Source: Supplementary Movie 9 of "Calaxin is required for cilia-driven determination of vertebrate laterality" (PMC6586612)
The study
Calaxin, encoded by Efcab1, is a calcium-binding protein associated with the outer dynein arms of cilia and flagella. The authors made Efcab1 knockout mice and zebrafish and examined sperm flagella and several kinds of motile cilia.

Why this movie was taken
It belongs to the part on ependymal cilia, which line the brain ventricles. The text cites Movies 9 and 10 together, without saying which genotype is which; from the usual order this one is probably the control (Efcab1+/- or wild type) and Movie 10 the knockout, but this is unsure. The bright dots appear to be 1 µm fluorescent beads, added to trace fluid near the ciliated surface of a brain slice; blurred rings look like beads out of focus. The methods give 150 µm slices from 13 to 17-week-old mice, a 20x objective and 200 frames per second (5 ms per frame). Playback speed is not stated. One field, no labels or clock; the faint brightness step down the middle is not explained. The scale bar is probably 50 µm, as in the matching figure.

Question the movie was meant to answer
Do the beads move over the ependymal surface, and if so in what direction, how fast and how uniformly?

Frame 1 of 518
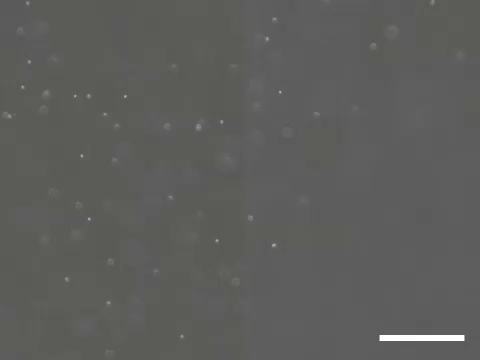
The ependyma is an epithelium of multiciliated cells lining the brain ventricles, and in this slice its cilia should border the bead-seeded fluid, although neither cells nor cilia can be made out here. From other work, each mature ependymal cell carries a tuft of motile cilia whose basal bodies share an orientation within the cell and with neighbouring cells, so their asymmetric beats add up to directional flow of cerebrospinal fluid close to the wall. Dynein arms slide the axonemal doublets to drive each beat. The outer arms chiefly set beat frequency and power, and calaxin sits with them as a calcium-binding partner. The experiment asks how well that machinery moves fluid. This is probably the calaxin-bearing control, but the genotype is unconfirmed.

The 1 µm beads are passive reporters, and they lie at several depths: sharp points are in the focal plane, while faint discs and rings are above or below it, so they may sample different distances from the cilia. They are scattered singly, more densely over one half of the field, which could reflect uneven seeding or where the tissue lies. Their compact images do not mean still fluid, since even at 100 µm/s a bead would shift only 0.5 µm in 5 ms. Whether the cilia are driving flow cannot yet be judged.

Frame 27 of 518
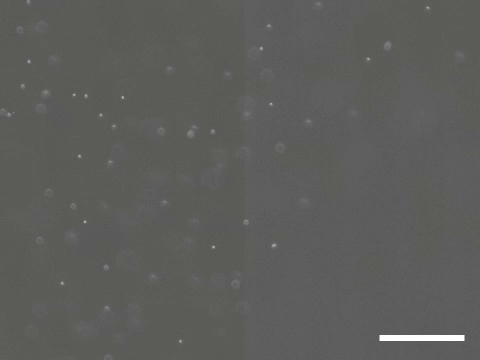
Fluid over the ependyma is flowing in a directed, graded way, which fits ciliary beats that add up rather than cancel. Beads across the middle drift steadily and obliquely toward the bead-rich side without reversing, neighbours moving on nearly parallel paths. The fastest cover about 8–13 µm if the bar is 50 µm. At 5 ms per frame that is roughly 60–100 µm/s, though the playback timing is unconfirmed. Diffusion would move a 1 µm bead only about half a micrometre in that time.

Speed falls to almost nothing among beads at the far edge of the dense side, and paths turn more sideways as they enter it, so the flow is probably strongest near an active ciliated patch and sheared away from it. One bright bead stays fixed while its neighbours move, ruling out stage drift; it is probably stuck to tissue. Some beads sharpen and others blur, suggesting the current also runs through depth. With the cilia unseen, residual bath flow remains possible.

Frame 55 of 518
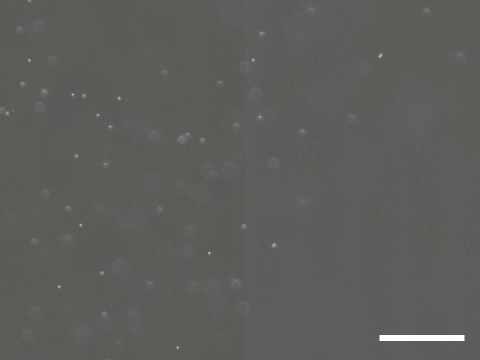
The current over the ependyma persists with much the same direction and pace, which fits sustained ciliary driving better than a brief disturbance. The fastest beads, rings in the middle of the field, cover about 13 µm in 28 frames and sharper ones about 8–10 µm, or roughly 60–90 µm/s on the same timing assumption. Mid-stream beads advance evenly, so any pulsing from individual strokes is averaged out there.

Flow slows to both sides of this band. On the sparse side it falls off abruptly, over roughly 10 µm, beside a region where no bead moves and the only beads present stay fixed. That region is probably the slice itself, with the ependyma along its border and the stream running alongside. Beads closest to this border move less evenly, slowing to almost nothing between advances, as individual strokes nearby could cause. At the far edge of the bead-rich half, several beads creep slightly upstream, perhaps the start of a return eddy.

In the sparse half, one particle, probably a bead doublet, sharpens while its moving neighbour blurs, supporting motion through depth. Driven flow alone does not reveal whether calaxin is present.

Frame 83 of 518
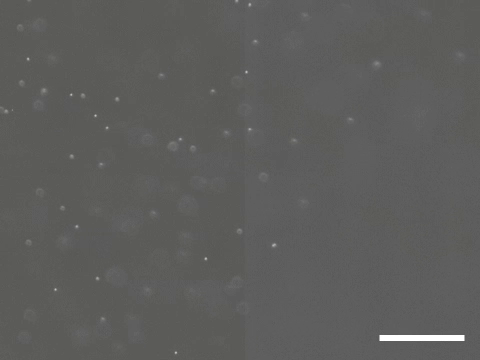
The ependymal surface is still bathed in a steady current, and beads sitting side by side now show that it is sheared through depth as well as across the field. In a close cluster just inside the bead-rich half, the sharp bead advances about 5 µm while two more defocused neighbours cover about 7 µm. The fastest tracers, at roughly 11 µm (about 80 µm/s on the same timing), are also out-of-focus rings. The focal plane is therefore not where flow peaks, and part of the sideways gradient I described earlier may reflect bead depth. Shear like this is expected near a wall driven by cilia. If the bead-free region is tissue, that wall borders the stream on its sparse side, but the frames do not show how its cilia are spread through depth.

The suspected doublet goes from sharp to a soft disc as it drifts, so it probably leaves the focal plane, though tumbling could add to its change in shape. New beads enter from upstream, while those at the far edge keep creeping upstream and outward, strengthening the case for a turning current there.

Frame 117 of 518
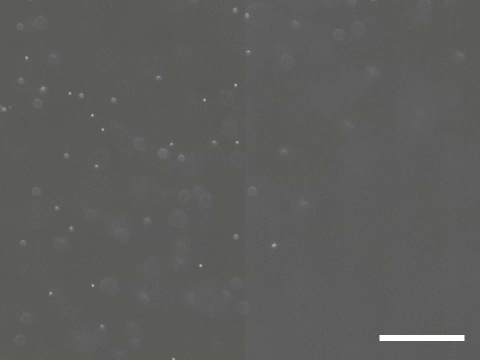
The ependyma's fluid is still moving steadily, and the flow now maps as a stream that is fast from its upstream end to mid-field, then spreads and slows. Fairly sharp tracers cover about 5–7 µm on entering upstream, about 10 µm mid-field (roughly 60 µm/s on the same timing) and only 2–3 µm deep in the bead-rich half. Faint, strongly defocused rings beside the mid-field beads cover about 13 µm, and a ring arriving upstream is just as fast, at about 80 µm/s, which supports shear through depth. Any ciliary driving is therefore probably spread along the stream.

Flow is not even everywhere. One soft bead beside the probable tissue border stalls for about 50 ms, then jumps about 2 µm in the next 55 ms while mid-stream beads glide past. Intermittent strokes nearby could do this, as could brief sticking.

The "turning current" needs narrowing: only beads at the upstream end of the far edge creep back, while those lower down continue sideways or obliquely downstream. One bead comes into focus as the suspected doublet blurs further, so flow probably has depth components in both directions. Calaxin status remains undetermined.

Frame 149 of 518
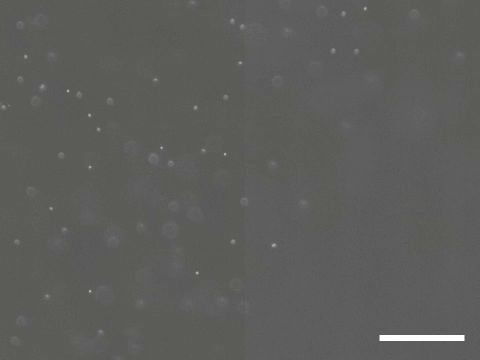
The ependymal current stays steady and directed, and its fast part again extends to the upstream end of the field. Two tracers entering from upstream sharpen from rings into compact beads while advancing about 10 and 14 µm (roughly 60–85 µm/s on the same timing). The fairly sharp beads mid-field cover 7–10 µm. Active cilia may therefore also line the upstream border, and much of the apparent speed pattern could reflect how far each bead is from the beating layer.

Depth motion is clearer too. Upstream beads come into focus while two sharp mid-field beads soften toward rings. If rings mark one side of focus, the stream probably shifts in depth one way, then back, as fluid might when passing over uneven tissue.

At the far edge of the bead-rich side the stream still fans out, with creep of only 1–2 µm. Several fixed beads beside the stream again exclude drift of the slice. None of this identifies the genotype.

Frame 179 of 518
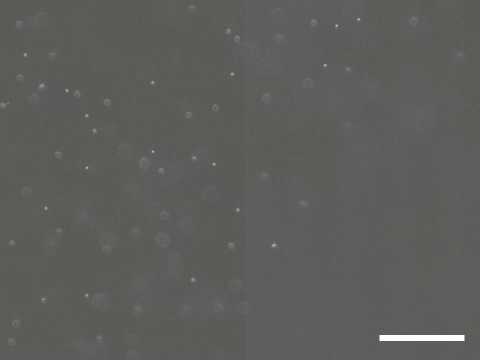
The ependymal current continues at the same pace and direction, and one bead now shows more clearly that fluid crosses the focal plane. Upstream of mid-field, a tracer sharpens from a compact disc to a point, then softens into a diffuse star while advancing about 11 µm (roughly 75 µm/s on the same timing). Rings and soft stars therefore probably mark opposite sides of focus, as spherical aberration would produce.

On that reading, this bead and others sharpening from rings upstream move one way in depth, while two mid-field beads expand from points into rings as they move the other way. A bead near those two instead softens toward a star, so the depth flow is more local than a single bend over uneven tissue. Patchy ciliary tufts could cause this, but so could tissue relief.

On the sparse flank, close to the probable tissue border, a ring advances nearly 4 µm in about 60 ms and then stalls for the rest of the interval. Intermittent stroking nearby is one explanation; the bead catching on the surface is another. The far edge still creeps by only about 1 µm, and attached beads look sharp, ringed or star-like.

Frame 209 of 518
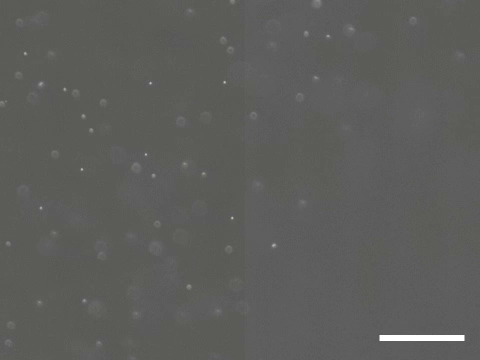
The ependymal current holds its pace and direction, and its movement through depth now appears to vary across the stream as well as along it. In the main band, several rings tighten and several points soften into stars, the same depth direction if my ring-to-star reading is right. On the band's bead-rich flank, two rings widen while covering about 6–7 µm, and two beads farther upstream widen slightly. This corrects my simpler upstream-versus-mid-field split. Fluid may be rising on one side and sinking on the other, as patchy tufts or uneven tissue could cause, but too few beads are tracked to show a roll.

The fastest tracer, a tightening ring in the band, covers about 13 µm (near 85 µm/s on the same timing), roughly twice as far as the slower widening ring. Being defocused therefore does not by itself predict speed; place in the stream and actual depth both probably matter. New beads keep arriving from upstream, and attached ones stay fixed.

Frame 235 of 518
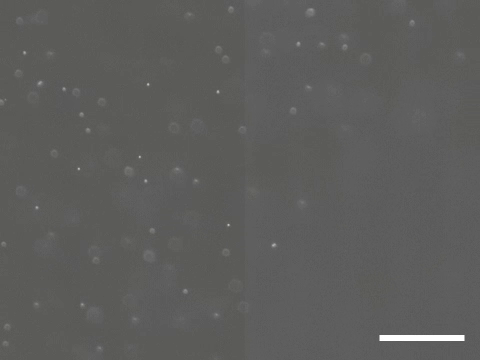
The ependymal current keeps its pace and direction, and two tracers that began almost superimposed now give the cleanest evidence of shear through depth. Near the upstream edge of the sparse half, one overlapping signal separates into a soft star and a ring that tightens into a compact bead. The star advances about 5 µm and the other about 10 µm, or roughly 40 versus 80 µm/s on the same timing.

Nearby rings generally outrun neighbouring stars too, covering about 9–10 µm against 5–7 µm, and the attached beads in this half are mostly star-like. This refines my last note: which side of focus a bead occupies does seem to matter locally, with faster fluid on the ring side. The slower star side probably lies nearer a no-slip surface, which could be glass or a sloping part of the tissue bordering the stream.

Deeper into the bead-rich half the rule weakens, as rings there slow while the stream spreads.

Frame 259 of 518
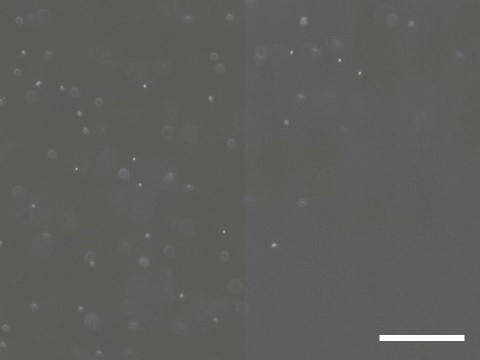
The ependymal current keeps its direction and even pace, and its depth motion repeats the earlier pattern, which makes a lasting flow structure more likely than chance bead wandering. Two rings upstream tighten to points while covering about 8–9 µm (roughly 70–75 µm/s on the same timing), while a neighbouring star advances about 5 µm, so the local rule of faster ring-side fluid holds. On the bead-rich flank, a sharp bead instead broadens into a small disc.

The attached beads now offer a possible reason why that rule fails elsewhere. Below mid-field, successive fixed beads run from star to sharp to ring, as if stuck to a surface that slopes through focus. A mobile ring near the last of these moves only about 2 µm, so there the ring side may be the slow, near-wall side. Sloping tissue would explain this, but beads on separate surfaces could too, and whether that wall carries beating cilia remains unseen.

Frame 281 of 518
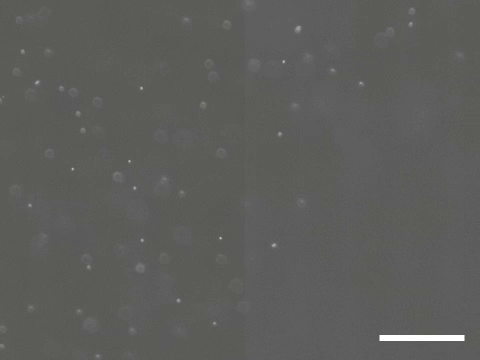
The ependymal current keeps its pace, but the stream now appears to fan out on the sparse side too. One tracer at that edge travels almost straight downstream, about 6 µm, while its neighbour covers about 7 µm obliquely toward the bead-rich half. Such divergence could come from ciliary patches pointing in slightly different directions, from uneven tissue, or from paths differing with depth.

Both beads, sharp when the interval began, soften into stars. The two rings that had tightened upstream have therefore probably crossed the focal plane, which strengthens the ring-to-star reading. On the bead-rich flank, two rings widen instead; the faster covers nearly 9 µm (roughly 80 µm/s on the same timing), so opposite depth motions persist side by side.

The faster-ring rule is weaker than I suggested: in the sparse half, a tightening ring covers about 8 µm and a nearby star about 7 µm. Beads attached beside the stream stay put. Calaxin status remains open.

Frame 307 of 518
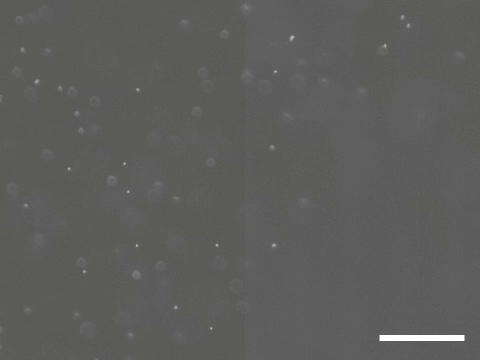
The ependymal current keeps its direction and even pace, and overlapping tracers again separate by depth, this time in the main stream. Just upstream of mid-field, a soft star advances about 5 µm while the broad disc beside it covers about 11 µm and tightens to a ring (roughly 40 versus 85 µm/s on the same timing). A neighbouring faint disc goes about 12 µm. This restores some weight to the faster-ring rule I had just weakened, at least in this part of the field.

Focus is still an imperfect guide. Near the upstream edge of the sparse half, two fairly sharp beads that start close together cover about 7 and 1.5 µm; the slow one is probably near a surface or partly tethered. The straight-travelling bead softens further and slows to about 5 µm. A broad disc upstream also moves nearly straight, so fanning on this side is not confined to one depth. On the bead-rich flank, three rings widen, repeating the opposite depth motion. None of this shows the cilia themselves.

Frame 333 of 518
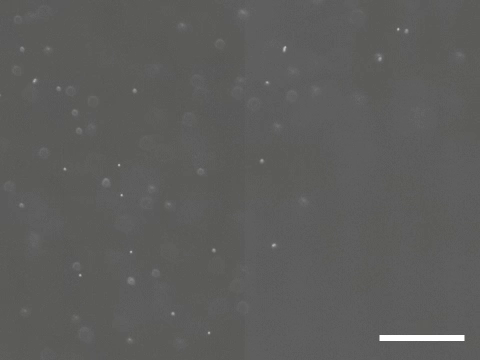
The ependymal current keeps its direction and even pace, and a close pair upstream shows that fluid on the ring side is not always the faster. There, a ring tightens to a compact bead over about 5 µm while the point just upstream of it softens to a star, covers nearly 7 µm and closes on it. Both shift the same way through focus, which supports the ring-to-star reading but breaks the speed rule at this spot. Nearer mid-field the rule holds: rings cover 10–12 µm (roughly 75–90 µm/s on the same timing) against 6–9 µm for nearby stars. The shear therefore probably varies locally, as uneven tissue or patchy cilia could cause.

The straight-travelling bead grows fainter and slows to about 4 µm, as if nearing a surface. The slow bead at the upstream edge, if I am following the same one, now covers about 3 µm, making tethering less likely. A probable doublet also appears to turn as it drifts, as shear would make it do. On the bead-rich flank, rings still widen.

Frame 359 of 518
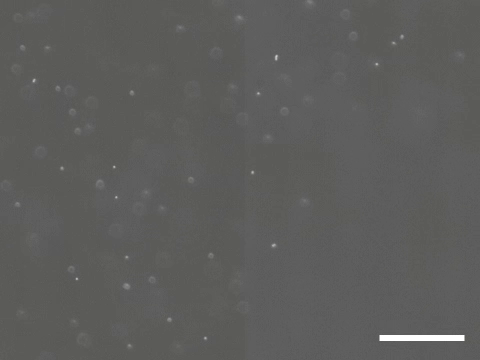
The ependymal current keeps its direction and even pace, but fast flow now clearly reaches into the sparse half's upstream part. A broad, faint ring tightens there as it travels almost straight downstream by about 12 µm (roughly 90 µm/s on the same timing). Near mid-field, rings cover about 10–11 µm obliquely, and in the bead-rich half tracers slow to 2–4 µm and turn more sideways. Straight travel upstream could therefore be part of a curved inflow, and I may have been too quick to call it fanning. Ciliary patches oriented differently could bend the stream, as could tissue relief.

The close upstream pair separates again. Although both look nearly in focus, the leading bead covers about 8 µm and its neighbour only 4 µm, so strong shear exists over a few micrometres and focus cannot rank speeds there. The probable doublet keeps turning as it drifts, as shear predicts. Attached beads stay put, and the cilia and calaxin status remain unseen.

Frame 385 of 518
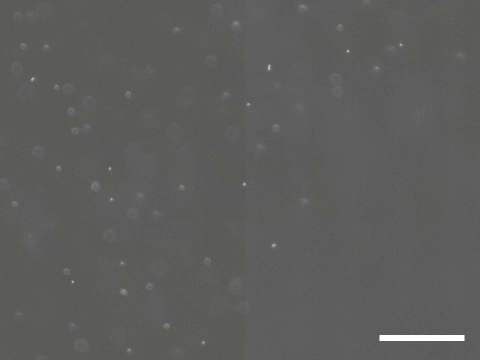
The ependymal current keeps its direction and even pace in mid-stream, and two rings in the upstream sparse half show speed rising with depth on the ring side. The wider, fainter ring covers about 12 µm and closes on a ring just ahead, which covers about 8 µm (roughly 90 versus 60 µm/s on the same timing). This suggests that fluid moves faster farther from focus here, as it would away from a no-slip surface or toward a beating layer.

On the sparse flank, three nearly focused beads cover only 3–5 µm, almost straight downstream, and two soften into stars. A ring about 20–30 µm nearer the stream covers nearly 10 µm while tightening to a point. The strong shear I reported within the close pair is gone because the leading bead has slowed, from about 65 to 25 µm/s. Speed beside the probable tissue border therefore changes within a fraction of a second, as local strokes or a small shift in bead depth could cause.

The probable doublet hardly turns. Elongated particles in shear linger near alignment with flow, so this does not contradict its earlier rotation. Attached beads remain fixed, and the cilia are still unseen.

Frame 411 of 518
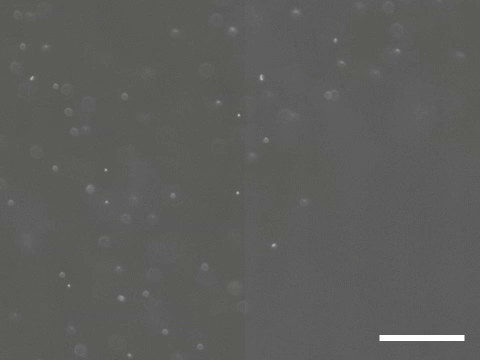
The ependymal current keeps its direction and even pace, and its opposing depth motions now look like mirror images across the stream. On the sparse side, a ring tightens to a point over about 8 µm while the point ahead of it softens to a star over the same distance. On the bead-rich flank, a star sharpens over about 6 µm, and a ring farther along widens over about 10 µm (roughly 80 µm/s on the same timing). Fluid therefore probably crosses focus in opposite senses on the two sides, as a rolling component or uneven tissue could cause.

In the sparse half, one ring covers about 11 µm while tightening and draws level with another that moves only 2–3 µm, though the two began similarly defocused. This weakens my last suggestion that speed rises simply with depth on the ring side; the slow bead may be near a local surface. Attached beads stay fixed, and neither cilia nor calaxin status can be read.

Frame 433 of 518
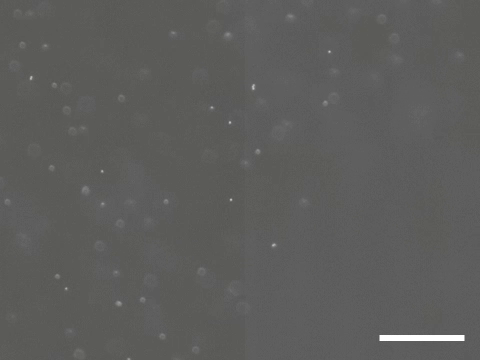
The ependymal current keeps its direction and even pace, and another overlapping pair in the main stream resolves strong shear through depth. Just upstream of mid-field, a broad ring draws away from the soft star it overlapped, advancing about 11 µm against 6 µm (roughly 100 versus 55 µm/s on the same timing). Cilia-driven flow near a wall could produce this, though which side the beating layer lies on is still hidden. In the upstream sparse half, one ring tightens over about 5 µm while the ring beside it creeps only 2 µm, so its persistent slowness fits a nearby surface or partial tethering.

The mirror-image pattern I proposed was too tidy: on the bead-rich flank a star does sharpen, but deeper in that half a ring tightens and a point softens into a star, the sparse-side sense. Depth motion is therefore probably local, following tissue relief or patchy cilia rather than one broad roll. Attached beads remain fixed, and calaxin status is still open.

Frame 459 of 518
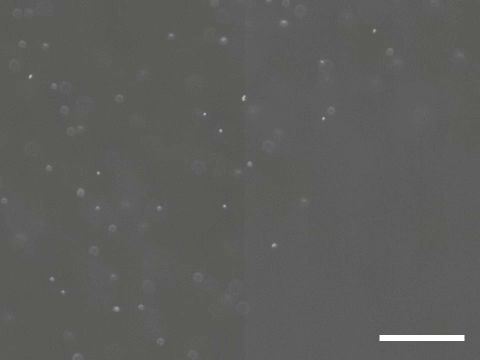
The ependymal current keeps its direction and even pace, and a small bead cluster now marks fluid in mid-stream running almost parallel to the focal plane. The cluster, my "probable doublet", stays sharp over nearly 9 µm (roughly 65 µm/s on the same timing) and barely turns. In the sparse half, two rings tighten to points over 8–9 µm and a point softens into a star, while on the bead-rich flank a star sharpens and a nearby point widens over 5–7 µm. The cluster may therefore sit where opposite depth motions meet, although deeper in that half a disc tightens again, so the pattern remains local.

I made too much of the slow ring upstream: apparently the same bead now covers over 7 µm, making lasting tethering unlikely. It may simply have left slow fluid. In the main stream, the formerly overlapping ring and star still separate, at about 10 against 7 µm. Attached beads stay fixed, and cilia and genotype remain unseen.

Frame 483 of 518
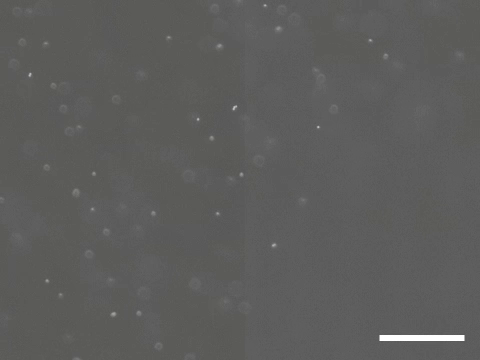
The ependymal current keeps its direction and even pace, and overlapping tracers in the upstream sparse half separate, again showing shear through depth. A ring draws clear of the soft star it overlapped, advancing about 8 µm against 6 µm (roughly 70 versus 50 µm/s on the same timing). In the main stream, another ring covers about 10 µm and its neighbouring star about 7 µm.

The new detail is a ring in the sparse half that creeps nearly 2 µm upstream and widens slightly, while a sharp bead close by travels about 6 µm downstream. That is more than diffusion would usually give, so weak backflow may lie beside or at a different depth from the forward stream, as patchy ciliary driving or uneven tissue could produce. One bead is thin evidence.

The mid-stream cluster stays sharp over nearly 8 µm but now turns noticeably, so shear still acts on it. Attached beads remain fixed; the cilia and calaxin status remain unseen.

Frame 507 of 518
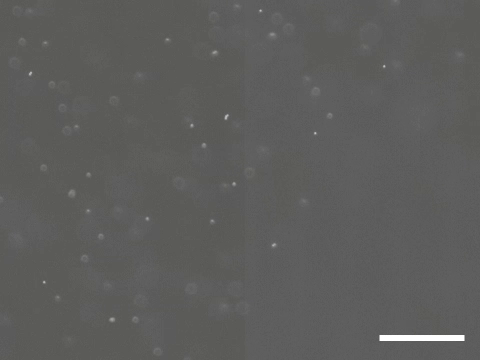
The ependymal current keeps its direction and even pace in mid-stream, and the pair of tracers separating upstream now shows that flow direction, as well as speed, varies through depth. The ring and the soft star cover similar distances, about 8 and 7 µm (roughly 65 and 60 µm/s on the same timing), but the star heads obliquely toward the bead-rich half while the ring goes straighter downstream. Ciliary tufts with somewhat different beat axes could twist the stream this way, as could tissue relief.

The ring in the sparse half that crept upstream backs up by about another 1 µm, then darts between 5 and 6 µm downstream in about 60 ms while tightening. Its backflow was therefore real but brief, while a sharp bead only about 15 µm away kept moving downstream. Such stop-and-go motion beside the probable tissue border fits patchy or intermittent strokes, although the bead may also be shifting between slow and fast layers.

The far edge still barely creeps, and attached beads stay fixed. The tracers thus show sustained, directed but non-uniform transport, consistent with working ependymal cilia. Without visible cilia or confirmed genotypes, neither their contribution nor calaxin's can be established here.

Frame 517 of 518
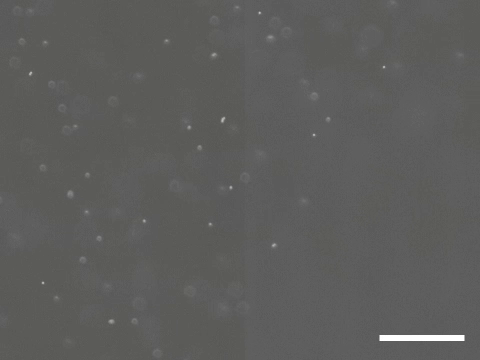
The ependymal current ends the clip still running at its earlier pace and direction. In ten frames (50 ms on the same timing), a ring at mid-stream advances about 4 µm, or 80 µm/s, the small cluster and its neighbours nearly 3 µm, and the far edge almost nothing. Shear also persists locally: in the upstream sparse half, a sharp bead covers about 1 µm while a nearby ring covers 2.4 µm.

Viscosity would damp motion within roughly 0.1 s over a region this size, so steady flow for about 2.6 s needs continuing drive, most simply beating cilia, although wider bath flow could also feed it. Reported ependymal beat frequencies run from about 11 Hz in mouse slices (PMC2791093) to above 60 Hz (PMC5651853), so this interval spans about half a stroke to three strokes. Mid-stream beads show no clear pulsing, whereas earlier stalls and surges were concentrated beside the probable tissue border, where ciliary driving would be felt most directly.

The movie therefore shows directed but uneven bead transport, mostly up to about 60–90 µm/s. Testing calaxin's role needs confirmed genotypes and comparison with the companion movie.

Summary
Ependymal cells line the brain ventricles. In other work, dynein arms power their ciliary beats, and aligned beat axes add up to directional fluid flow. Neither cells nor cilia are visible here, so the beads report only the fluid. Times and speeds assume real-time 5 ms frames and a 50 µm bar.

By 0.13 s a steady current crosses the field obliquely, and it is still running at 2.6 s with the same local speeds. It runs beside a region holding only fixed beads, probably the slice, whose border would carry the ependyma. Mid-stream beads average about 40–75 µm/s along their paths, the fastest reaching 80–100 µm/s over short stretches, then slow and turn sideways in the bead-rich half. At the upstream end of the far edge, beads creep upstream at only about 5 µm/s. From about 0.4 s onward, neighbouring or overlapping beads separate at different speeds, showing shear through depth. Beside the probable tissue border, beads stall, surge and occasionally back up. Attached beads stay fixed, which argues against slice drift. Sustained flow needs continuing drive, most simply cilia, but bath flow is not excluded.

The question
The movie partly answers the question. The beads clearly move in a shared overall direction, and frames 1–55 establish this. Comparing frames 149, 281, 411 and 517 shows that it persists. Speeds are about 40–75 µm/s in the main stream, with some faster beads, falling to a few µm/s at the far edge. Mid-stream transport is steady in time but uneven in space and depth: frames 235, 307 and 433 show overlapping beads separating, and frame 507 shows directions differing too. Absolute speed depends on unconfirmed timing and scale. The movie does not show that cilia drive the flow or whether calaxin matters, and the ependymal border is only inferred. Movie 10 also shows directed bead streams, so flow alone does not separate the genotypes. That needs visible cilia, confirmed genotypes and matched bead tracking.

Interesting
1. Beads circle a quiet, bead-poor area in one sense throughout the clip: they leave the stream at about 15 µm/s, turn sideways, then creep upstream along the far edge at about 5 µm/s. This is probably part of an eddy fed by the stream. I am confident of the turning, but the closing side lies outside the field. Bead tracking over a wider field, with cilia labelled, would test it.

2. Beads often change from ring to star in the sparse half, but many widen into rings on the bead-rich flank. Fluid probably rises and sinks in different places over patchy cilia or uneven tissue. Opposite focus changes are clear; their cause and any single roll are uncertain. A calibrated focal stack, combined with a map of tufts and tissue height, would separate these.

3. Stop-and-go motion is concentrated beside the probable tissue border. Beads within about 13 µm of it fluctuate along the flow about three times as much as far-edge beads; frames 149–179 show a surge and stall, and frames 459–507 a brief reversal. Mid-stream beads glide evenly. Nearby strokes probably cause this, with distance smoothing them out, but no single beat frequency stands out, and brief sticking or changes in bead depth could contribute. Filming the cilia and beads together would test it, as would stopping the beat.

